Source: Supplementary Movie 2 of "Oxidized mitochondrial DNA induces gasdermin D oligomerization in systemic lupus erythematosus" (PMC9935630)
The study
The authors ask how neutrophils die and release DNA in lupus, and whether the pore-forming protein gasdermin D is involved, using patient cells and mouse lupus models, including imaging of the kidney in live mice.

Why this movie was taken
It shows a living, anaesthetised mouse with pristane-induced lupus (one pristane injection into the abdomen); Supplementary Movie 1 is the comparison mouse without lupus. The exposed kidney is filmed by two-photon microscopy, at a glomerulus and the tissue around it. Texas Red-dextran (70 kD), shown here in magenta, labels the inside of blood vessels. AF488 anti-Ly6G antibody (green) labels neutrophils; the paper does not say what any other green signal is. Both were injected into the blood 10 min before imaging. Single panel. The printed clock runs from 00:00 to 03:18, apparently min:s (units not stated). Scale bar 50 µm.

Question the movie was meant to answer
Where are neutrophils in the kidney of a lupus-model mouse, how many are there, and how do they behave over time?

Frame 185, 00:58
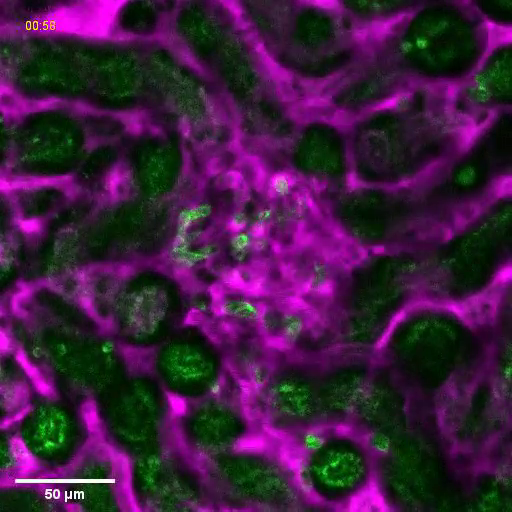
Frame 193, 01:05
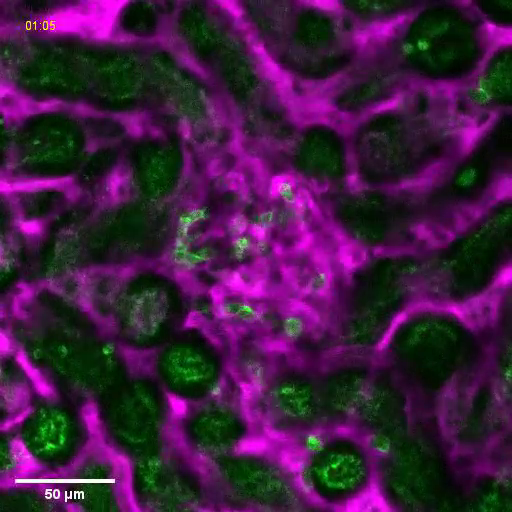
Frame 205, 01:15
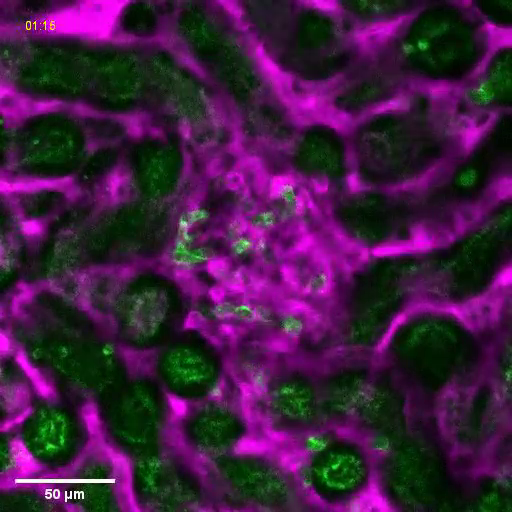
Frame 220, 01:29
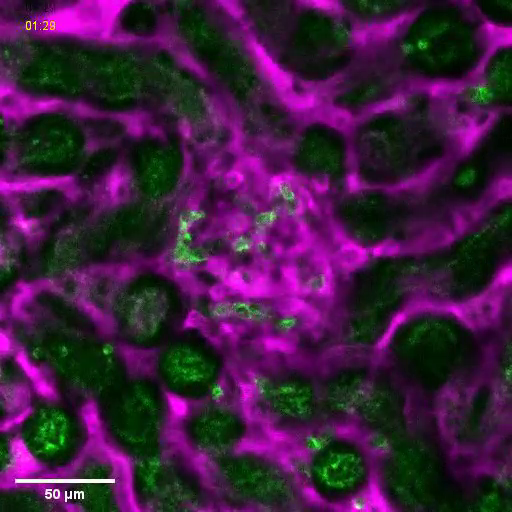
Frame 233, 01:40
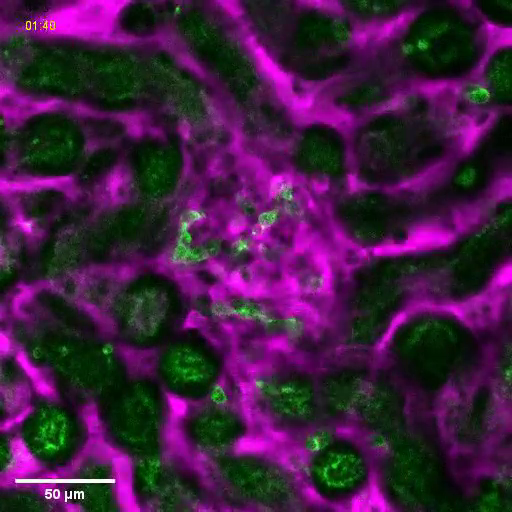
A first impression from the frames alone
A resident neutrophil closes on a newly arrested one until they form a single mass. Seen: the newcomer stops in the loop by about 01:05. The cell below widens from a bright tip into a whole cell from about 01:05. Between 01:48 and 02:18 labelled surface fills the gap. By 02:52 to 03:18 there is one rounded mass, and its lower tip lies several micrometres nearer the newcomer than the lower cell did at 01:48. Established: neutrophils in other tissues can recruit and cluster with one another. Inference: the later cell may attract or be pulled toward its neighbour, so clustering may come from cell-to-cell interaction and not only from independent adhesion. A shared narrow loop, or a third cell entering focus between them, could look the same.

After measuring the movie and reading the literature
Two kidney neutrophils merge, but attraction is unproven
In a lupus-model mouse kidney, two labelled white blood cells in a tiny filter vessel come to look like one mass, but a labelled cell had moved through part of the same space before the second one arrived, and extra material came into view as they merged, so the movie cannot show that one attracted the other.

The tests that attraction needs were not available: no z-stack, second neutrophil colour or blockade, and too few cells for a random-pair comparison, which I did not make. The finding rests on 1 pair, in one plane of one movie.

What is seen is partly as described. A neutrophil lodges in the upper loop at frame 185, and by the end it and the labelled cell below look like one mass. At a middle threshold they are separate until about frame 240 and joined from 250; at a low threshold a dim link is present from frame 200 on. The mass's lower edge then shortens about 9 µm at roughly 0.2 µm/s. Drift and display changes are too small to explain this.

The proposed cause is not supported. Before the newcomer lodged, one or two linked labelled bodies already reached into part of the gap and withdrew 9-10 µm. After the arrival the lower cell first extends away; most shortening follows contact. Labelled area rises 1.8-fold and summed green 2.2-fold, so more than two visible cells closing a gap is involved, although part of that rise is tuft-wide. A dim patch beside the gap appears and brightens, as the newcomer's hidden part or a third cell would.

Several measurements speak for an interaction. The earlier bodies covered only 38% of the later bridge. At the highest threshold their withdrawal was slower than the later approach. The lower cell's near edge was still for about 20 s before the arrival and advanced only afterwards. The joining lasts. A second pair lower in the tuft may also merge: one cell disappears as its neighbour grows by a similar area, though a cell is again at its place at the end. The gap was dextran-poor, so an open shared capillary is not shown either.

My best account, inferred at about 65%, is ordinary crawling and shape change of neutrophils in the same or adjoining capillary segments, with out-of-plane material joining in. Attraction stays possible at 10-15%.

None of the 5 other movies shows a clear repeat, a weak negative because only Movie 1 shares the labels. The paper reports capture, accumulation and counts, not pair behaviour. Glomerular neutrophil retention and crawling are known, as are intravascular neutrophil clusters and trains in lung. What remains new is one example in a lupus glomerulus, without a cause.

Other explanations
1. Attraction or pulling between the cells: about 15%. For: near edge advances only after arrival, lasting contact, possible second merging pair. Against: first movement is away, an earlier excursion into part of the same space had no lodged neighbour, most shortening follows contact. No test separates this from chance approach.

2. A third cell, or the newcomer's out-of-plane part, as the whole explanation of the bridge: about 15%; likely a part of the preferred account. For: dim patch at x 288-291, area and summed green rising 1.8- and 2.2-fold. Against: the lower edge also shortens by about 9 µm, and part of the area rise is tuft-wide.

3. Whole-field drift, focus or display change: about 5%. Tubule-region red correlation stays at 0.88 or above and tubule green is steady. The tuft correlation falls to 0.71, so local tuft deformation is not excluded.

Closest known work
Nearest: PMC10909409 (opened, passages): glomerular neutrophils retained in capillaries, static or crawling, dwell about 3.5 min untreated; prolonged retention in acute inflammation. Same: anti-Ly6G intravital imaging, intravascular retention and crawling. Differs: no pair merging in the passages read.
PMC9134083 (opened, passages): glomerular neutrophil adhesion and dwell time in lupus-prone Lyn-deficient mice. Differs: no pair approach in the passages read.
PMC8089477 (opened, passages): lung intravascular neutrophils cluster, and clusters enlarge as circulating neutrophils stop, after E. coli. Differs: organ and stimulus.
PMC12077900 (opened, passages): neutrophil 'trains' in lung capillaries after kidney injury, tied to monocytes and CXCL2. Differs: organ, monocyte-led.
PMC7372224 (not opened, search abstract): neutrophil swarming in damaged tissue through LTB4 and connexins.
Left as new: only 1 detailed example of two neutrophils coming to one mass in a pristane-lupus glomerulus, without a cause.

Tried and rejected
- Whole-field drift or gain change as sole cause: rejected.
- Pure threshold effect: the time of joining depends on threshold (245-270 at 70-100; no gap at 45), but the later edge shortening holds at 45, 60 and 80.
- My own earlier wording that labelled material covered 'most' of the space: rejected; it is 38% of the later bridge.
- My own use of the second pair as evidence that links dissolve: withdrawn; its right cell may instead have merged.
- Random-pair comparison: not made.
- Literature searches: no direct match for attraction between glomerular neutrophils; openly licensed papers only.

